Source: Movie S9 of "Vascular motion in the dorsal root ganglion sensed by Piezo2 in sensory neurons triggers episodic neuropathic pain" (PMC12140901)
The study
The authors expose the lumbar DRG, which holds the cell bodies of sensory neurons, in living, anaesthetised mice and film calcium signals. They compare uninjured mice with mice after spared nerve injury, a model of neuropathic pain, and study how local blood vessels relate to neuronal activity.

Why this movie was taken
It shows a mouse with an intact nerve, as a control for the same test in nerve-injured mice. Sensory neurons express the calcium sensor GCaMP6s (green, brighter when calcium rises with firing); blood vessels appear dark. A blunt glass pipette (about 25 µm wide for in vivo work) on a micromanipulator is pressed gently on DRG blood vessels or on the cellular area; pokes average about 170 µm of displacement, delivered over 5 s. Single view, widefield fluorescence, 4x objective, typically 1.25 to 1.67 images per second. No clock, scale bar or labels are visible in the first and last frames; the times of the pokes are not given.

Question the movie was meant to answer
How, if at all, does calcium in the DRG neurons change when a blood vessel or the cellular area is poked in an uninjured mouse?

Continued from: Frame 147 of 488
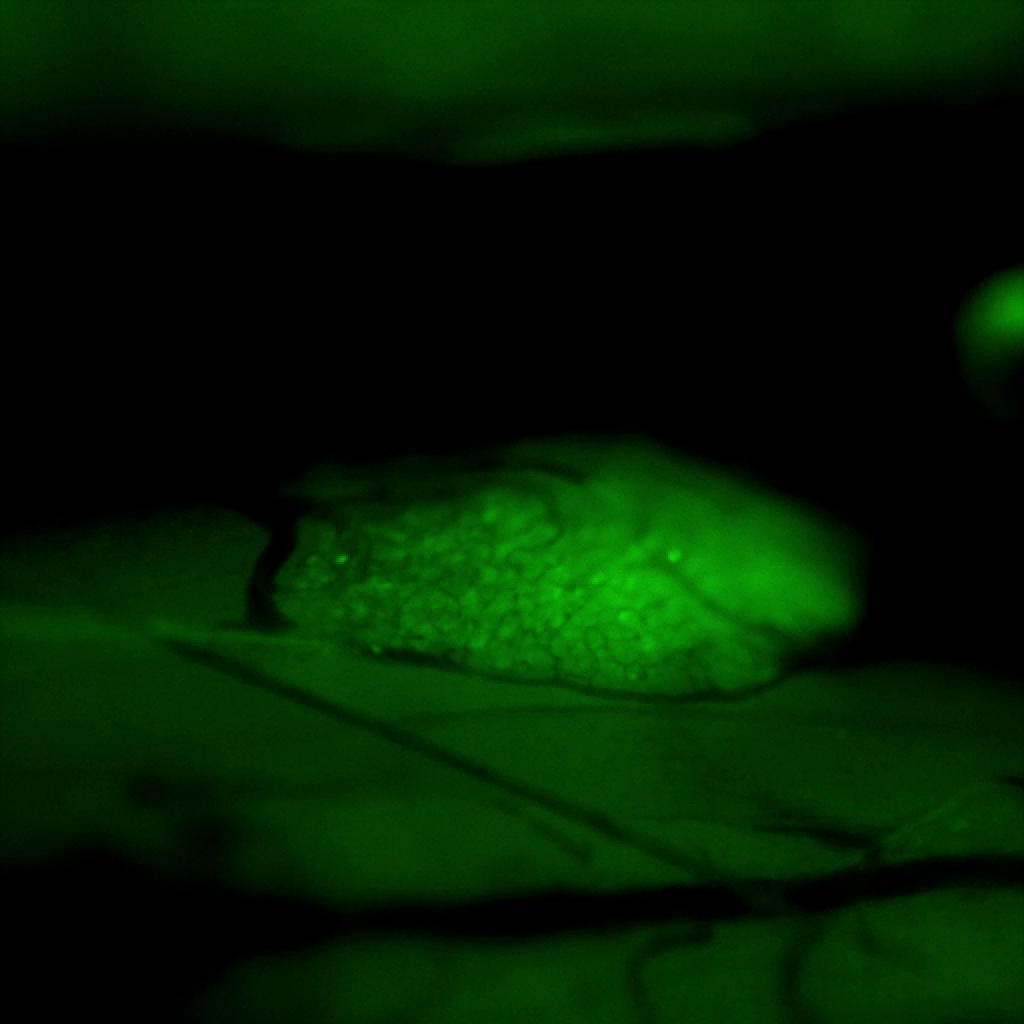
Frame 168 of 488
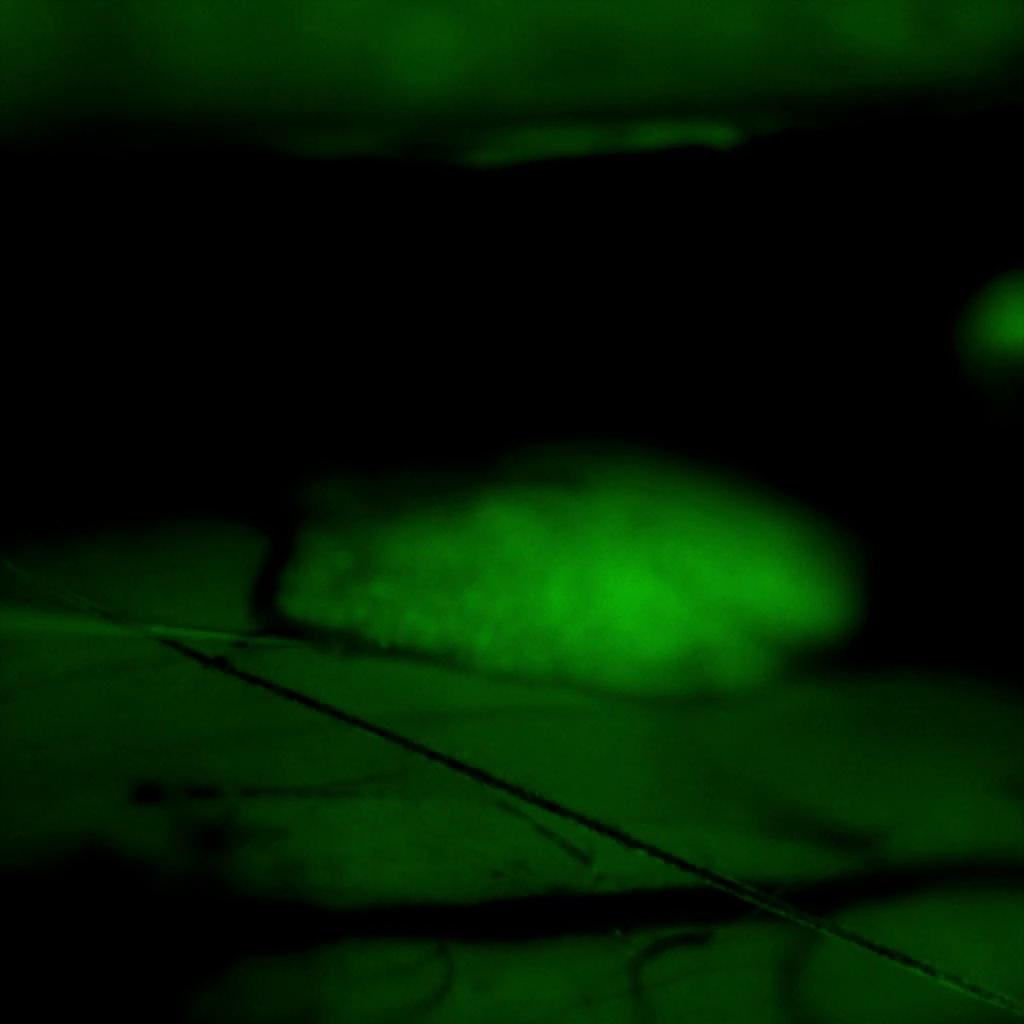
The large vessel refills at its bend as the press is released, and the neurons around it show no clear calcium response. The lumen stays interrupted for most of the interval, then becomes dark and continuous again within about four images while the somata are still resolved. Blood probably flows back as the wall springs open, and the somata recoil away from the large vessel at the same moment. This joint movement makes a shaft that merely covered the vessel a weaker explanation. If each frame is one image, the gap lasts another 10 to 14 s here, longer than the nominal 5 s poke, so the pipette was probably held in place.

Until the release, focus is steady enough to judge the cells. Somata next to the press keep their brightness, as do the two small bright ones, so neither deforming the wall nor refilling it evidently drives strong firing here. Weak or deeper responses could be missed. The final blur lies across the whole ganglion while the fibre above it sharpens, so the focus has been raised, probably to reposition the pipette, and late responses are hidden.

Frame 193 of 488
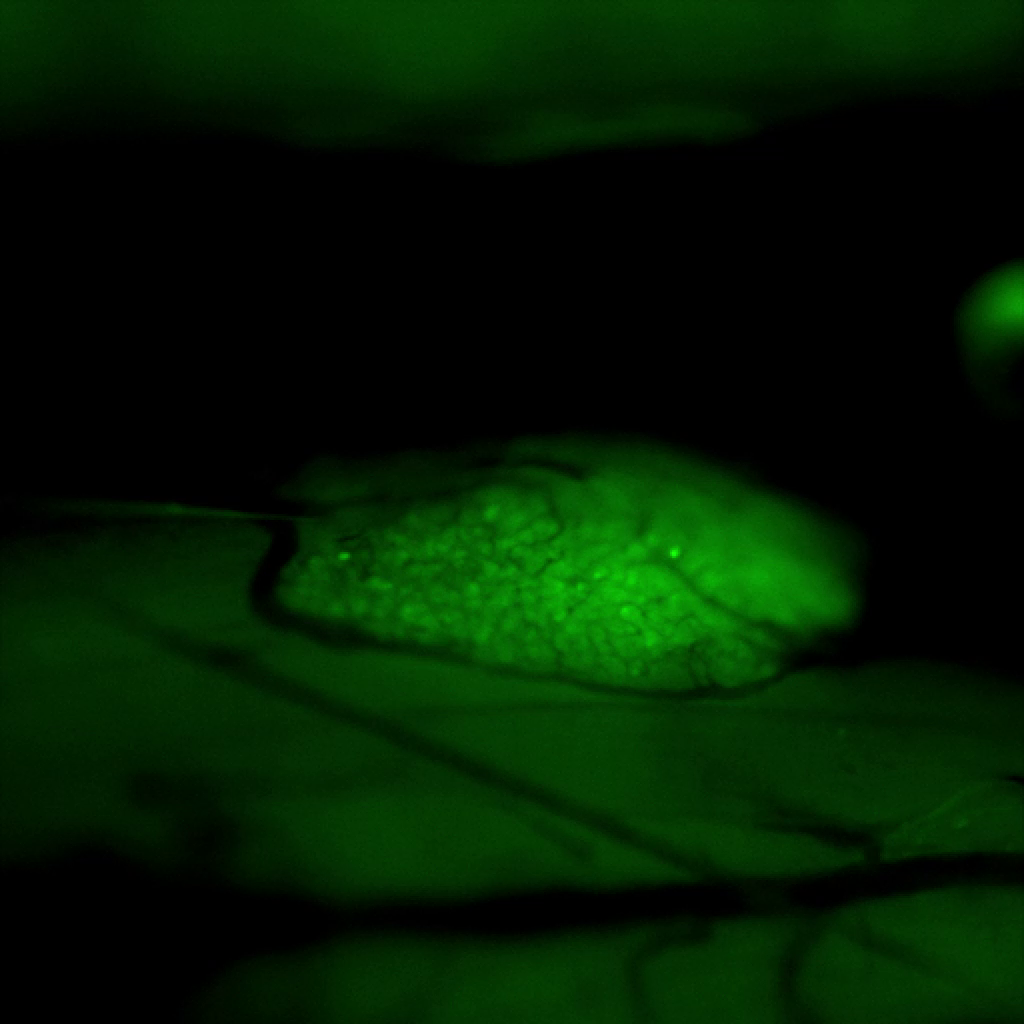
The neurons come back into view with no clear response left over from the first press, while the pipette is moved to a new site on the same large vessel. During the blurred phase the pale shaft swings from the vessel's lower bend to its other end, beside the ganglion's outer edge. This supports my guess that the focus was raised to reposition it. The shaft now lies at or just above that end, but the lumen below stays dark and wide, so I cannot say a second press has begun.

Focus then passes down through the domed ganglion, resolving somata near the large vessel first and the finer vessels at the far end next, before rising slightly. The soma beside the finer vessel brightens and softens with that sweep, so its changes do not indicate firing. Responses after release that faded within the roughly 5 to 10 s of blur would have been missed. The resolved cells now give a baseline for the next press.

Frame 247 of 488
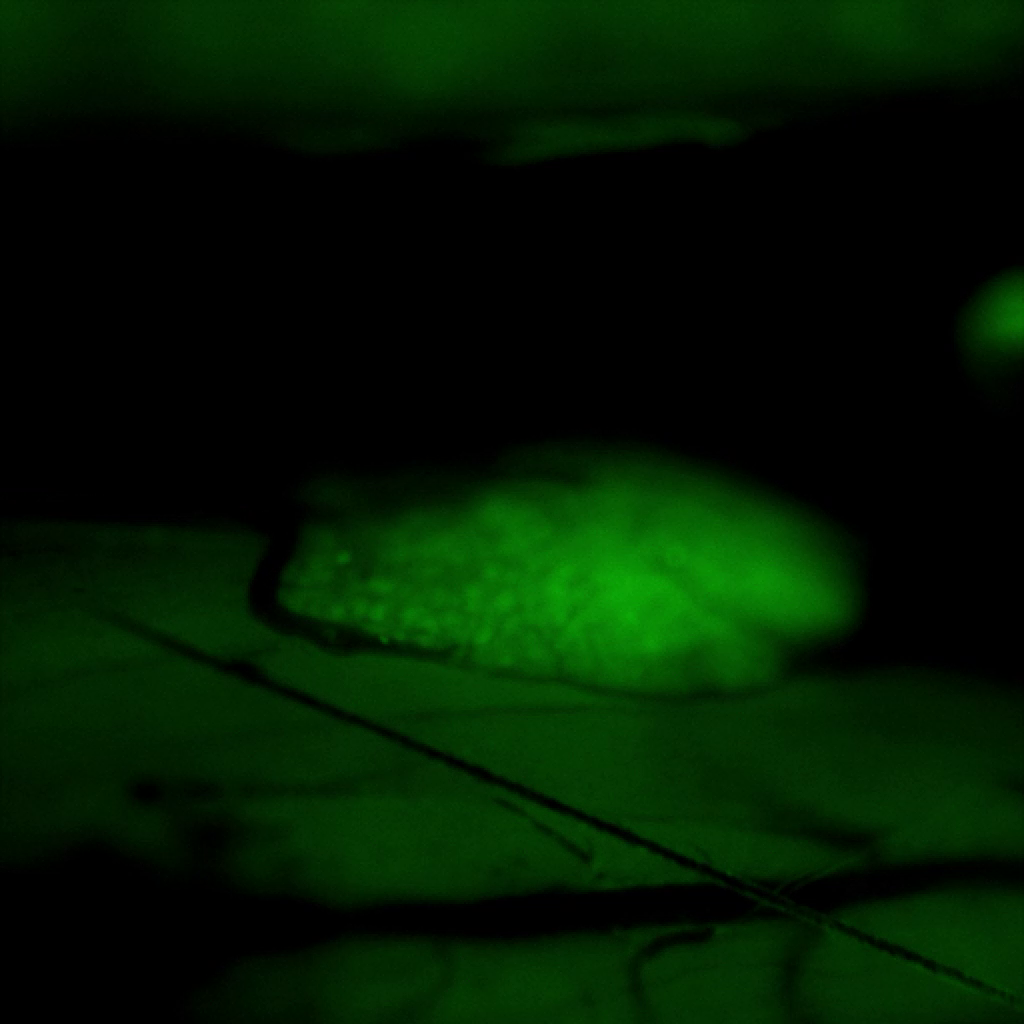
The large vessel is pressed twice at the end beside the ganglion's outer edge, and its neurons give no clustered response, though one distant soma brightens during the second press. Each time the shaft advances over the vessel, the lumen there pales and parts, and the ganglion's corner beside it sinks out of focus while the rest of the ganglion shifts by about one to one and a half per cent of its length. Each time the lumen is dark and the corner back in place within a few images of release. If each frame is one image, the presses last roughly 6 to 9 s and 10 to 14 s, and compression explains them better than a shaft merely covering the vessel.

During the second hold, with focus steady, a small soma in the middle of the ganglion brightens by about 30% over some 3 s, peaks around release and fades within a few seconds as focus rises. Its neighbours stay flat, so this looks like a genuine calcium transient. It starts 7 to 10 s after contact and lies about 40% of the ganglion's length from the shaft, so it could equally be spontaneous. Somata in the indented corner are blurred or covered, so a local response there could be missed.

The focus then rises and the shaft fades from the vessel as it is lifted away.

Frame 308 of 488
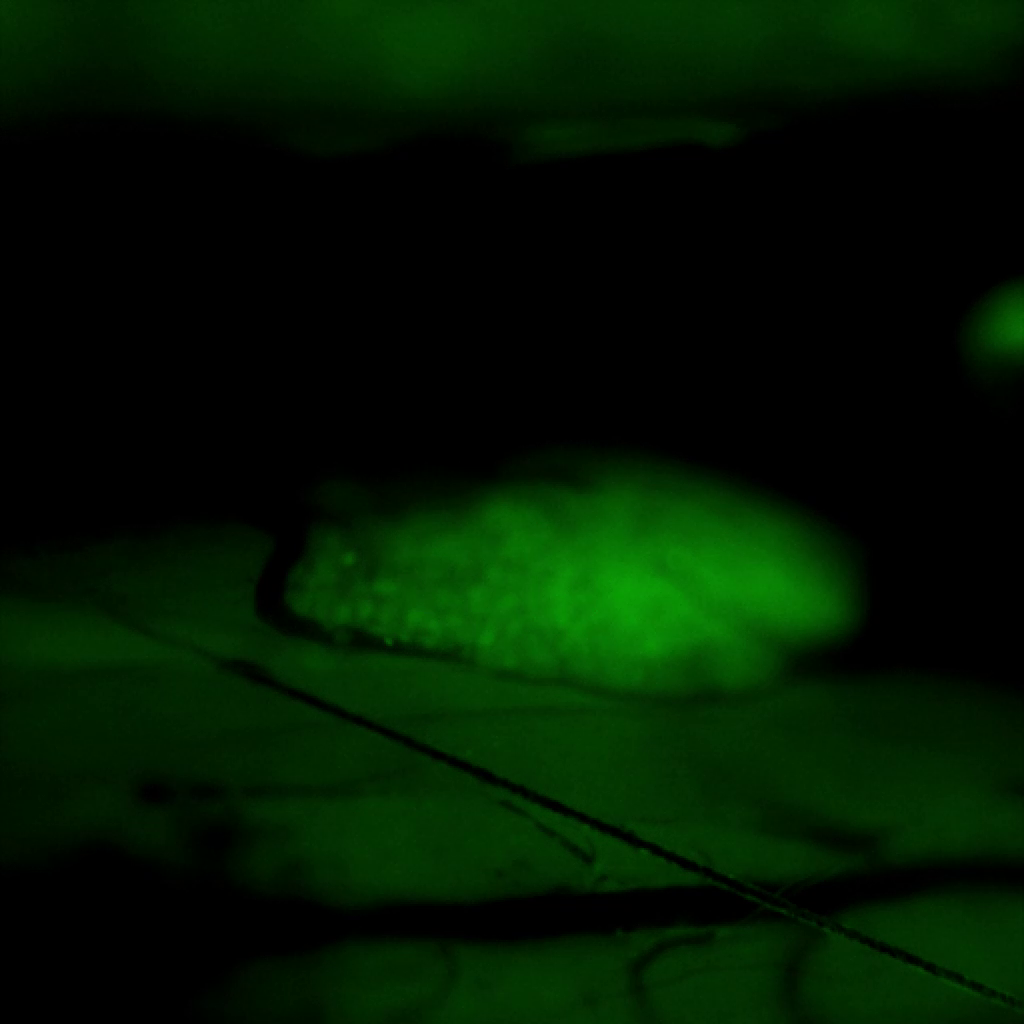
The large vessel is probably pressed again at its lower bend, where it was pressed before, and the neurons still give no clear calcium response. The shaft returns to the bend and lies over it without parting the lumen at first. As the somata sharpen, the lumen breaks there and stays interrupted for about 12 images (roughly 7 to 10 s if each frame is one image), while the stretches on either side remain dark and the somata are drawn slightly toward the large vessel. The lumen closes again within about two images and the tissue moves back while the somata are still sharp. The release is therefore visible, and the vessel refills as promptly as after the first press.

During the gap and the refilling, neither nearby nor distant somata brighten together. One small cell beside the bright soma near the large vessel stands out, but it did so earlier at a similar depth, so focus explains it. The bright soma by the finer vessel simply reappears and fades with focus.

The focus then rises, hiding any later response, and the shaft slides past the bend and along the ganglion's lower border.

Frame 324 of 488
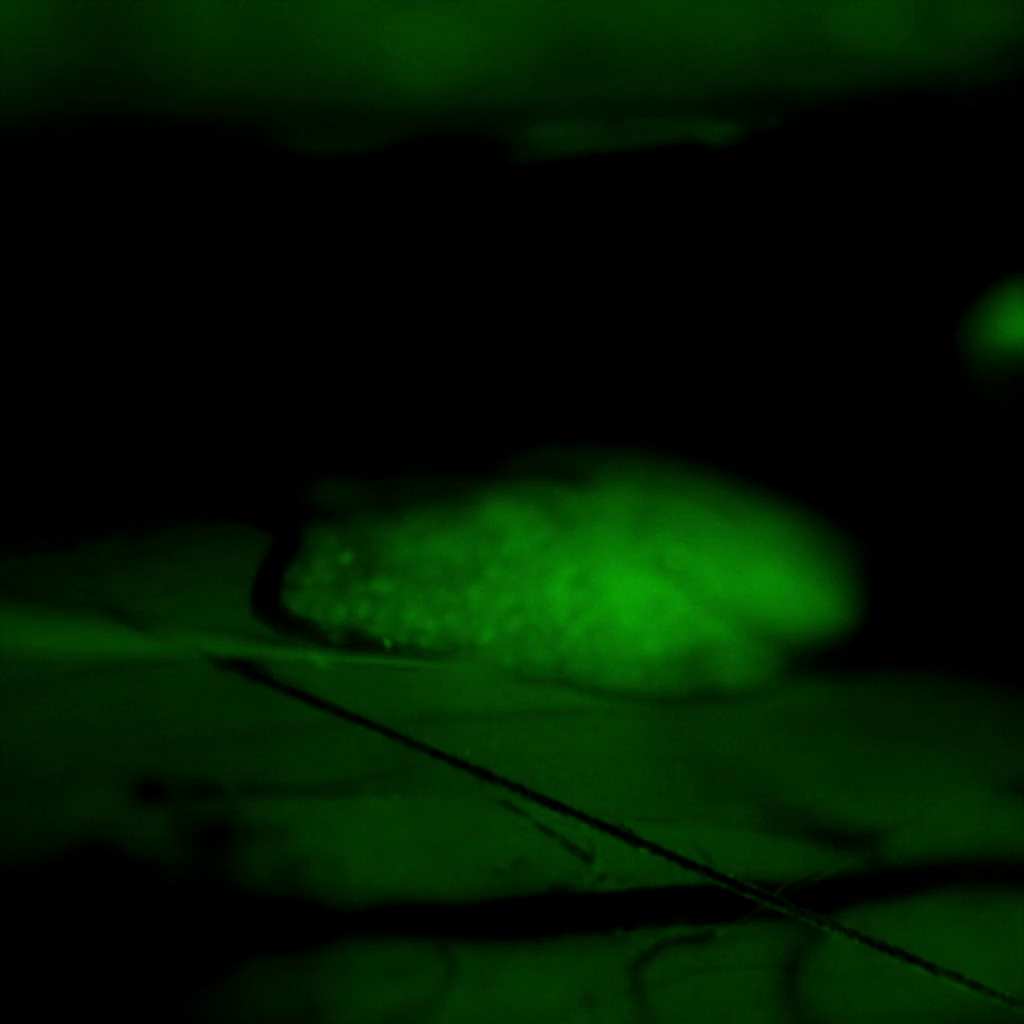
The neurons stay at baseline while the pipette is brought toward a new site. For most of the interval the somata near the large vessel remain resolved and steady, roughly 8 to 10 s if each frame is one image. The two small bright cells at this end keep their brightness, and no neighbour joins them. The vessel's lumen is dark and continuous around the bend, so the wall has recovered from the previous press, with no sign of a delayed neuronal response at this focal depth.

In the last few images the shaft sharpens from a diffuse band into a narrow, tapering line, probably because the pipette is lowered toward the focal plane. It now passes outside the bend and ends along the ganglion's lower border, next to the vessel's thinner continuation and the somata lining it. The next target could be that stretch of vessel or the cells, but neither is visibly dented. The shaft partly covers the vessel there, so contact cannot be confirmed.

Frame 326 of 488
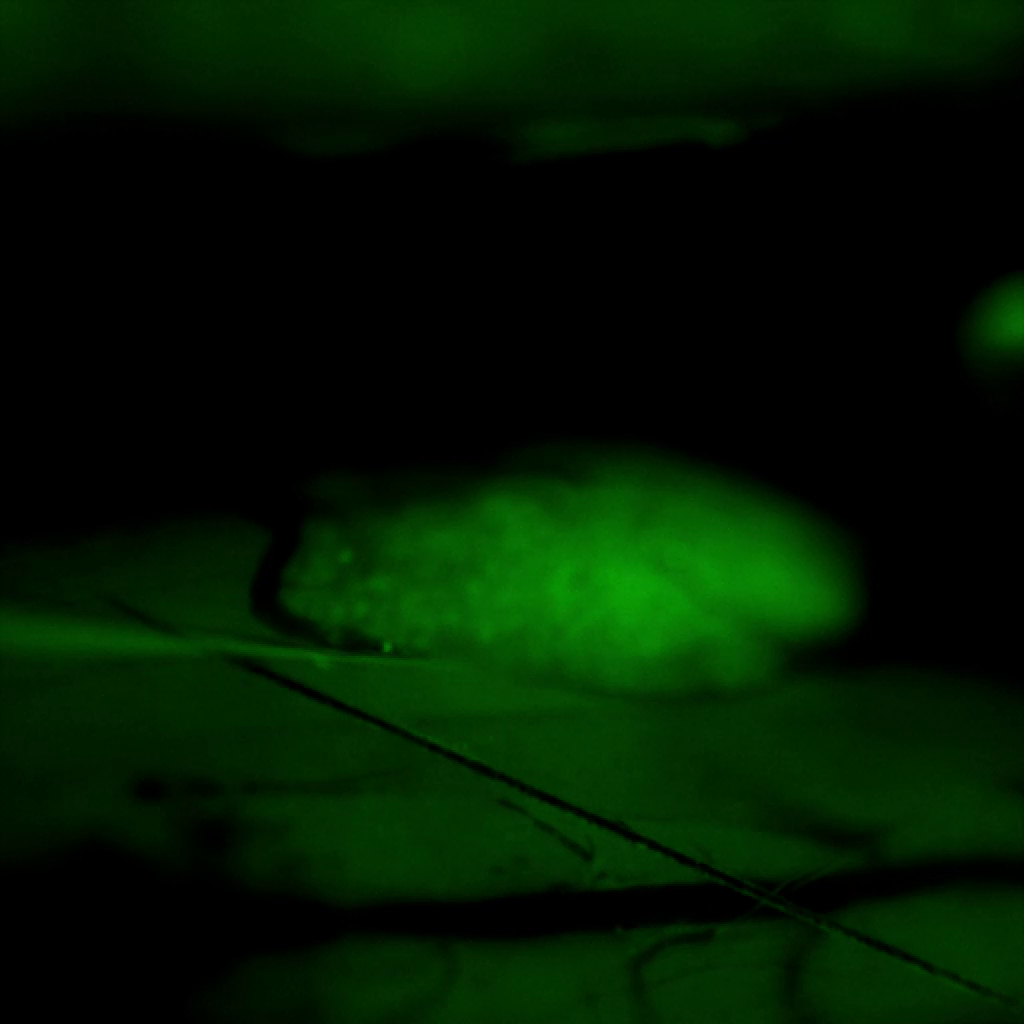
The neurons stay at baseline over these two image intervals, roughly 1 to 2 s, while the focus probably rises slightly, perhaps to follow the pipette as it nears the ganglion's lower border. Somata in the middle and along that border blur together, while the loose fibre above the tract becomes thinner and sharper. This loss of contrast spans many cells at once, so it does not mean that their calcium has fallen.

The small bright cell at the border beside the pipette keeps its brightness but sits very slightly nearer the shaft, while the bright cell further inside the ganglion stays put. Light contact could shift the border in this way, but so could a change of focus on its sloping edge. The large vessel stays dark and continuous around its bend, with no clear dent or interruption where the shaft meets the border, so a new press is not yet established.

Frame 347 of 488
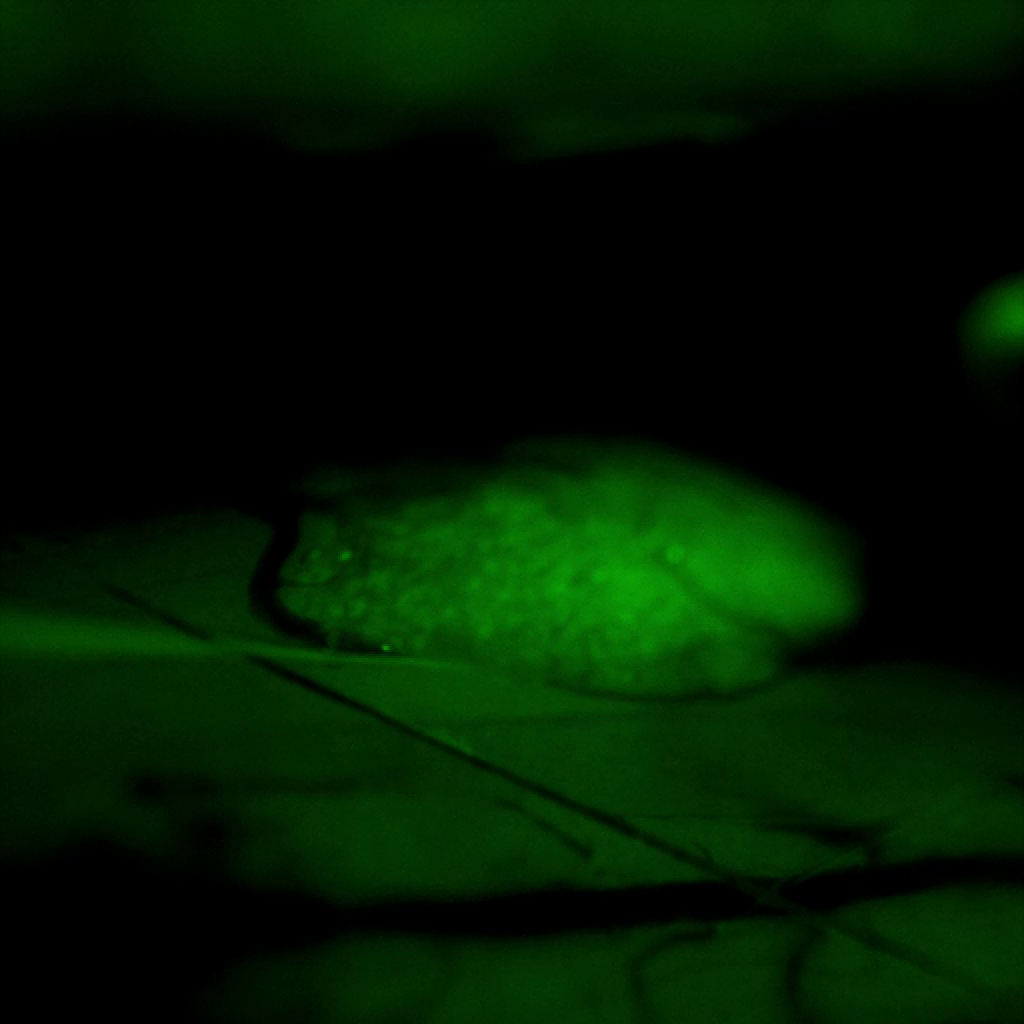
The pipette presses the ganglion's lower border, and the neurons show no clear calcium response while it is held. Over the first few images the outer edge moves outward and the whole ganglion shifts toward the large vessel by about one per cent of its length, then stays there until the end, as expected of a dome being flattened. The thin border vessel is interrupted for a short stretch ahead of the shaft's tip, while the large vessel stays dark and continuous. A second small step, in which the near end moves a little more and the fibre shifts, suggests that the pipette advances further partway through.

As the press begins, somata across most of the ganglion sharpen together with the fine vessels between them, and the soma beside the finer vessel reappears. This is a change of focal depth, not synchronous firing. With the second step a few rounded somata near the border become distinct, but they move with the tissue, so altered depth explains them best.

The small bright cell beside the pipette stays bright without a clear rise, and no wave spreads from it over roughly 10 s. Cells covered by the shaft cannot be judged.

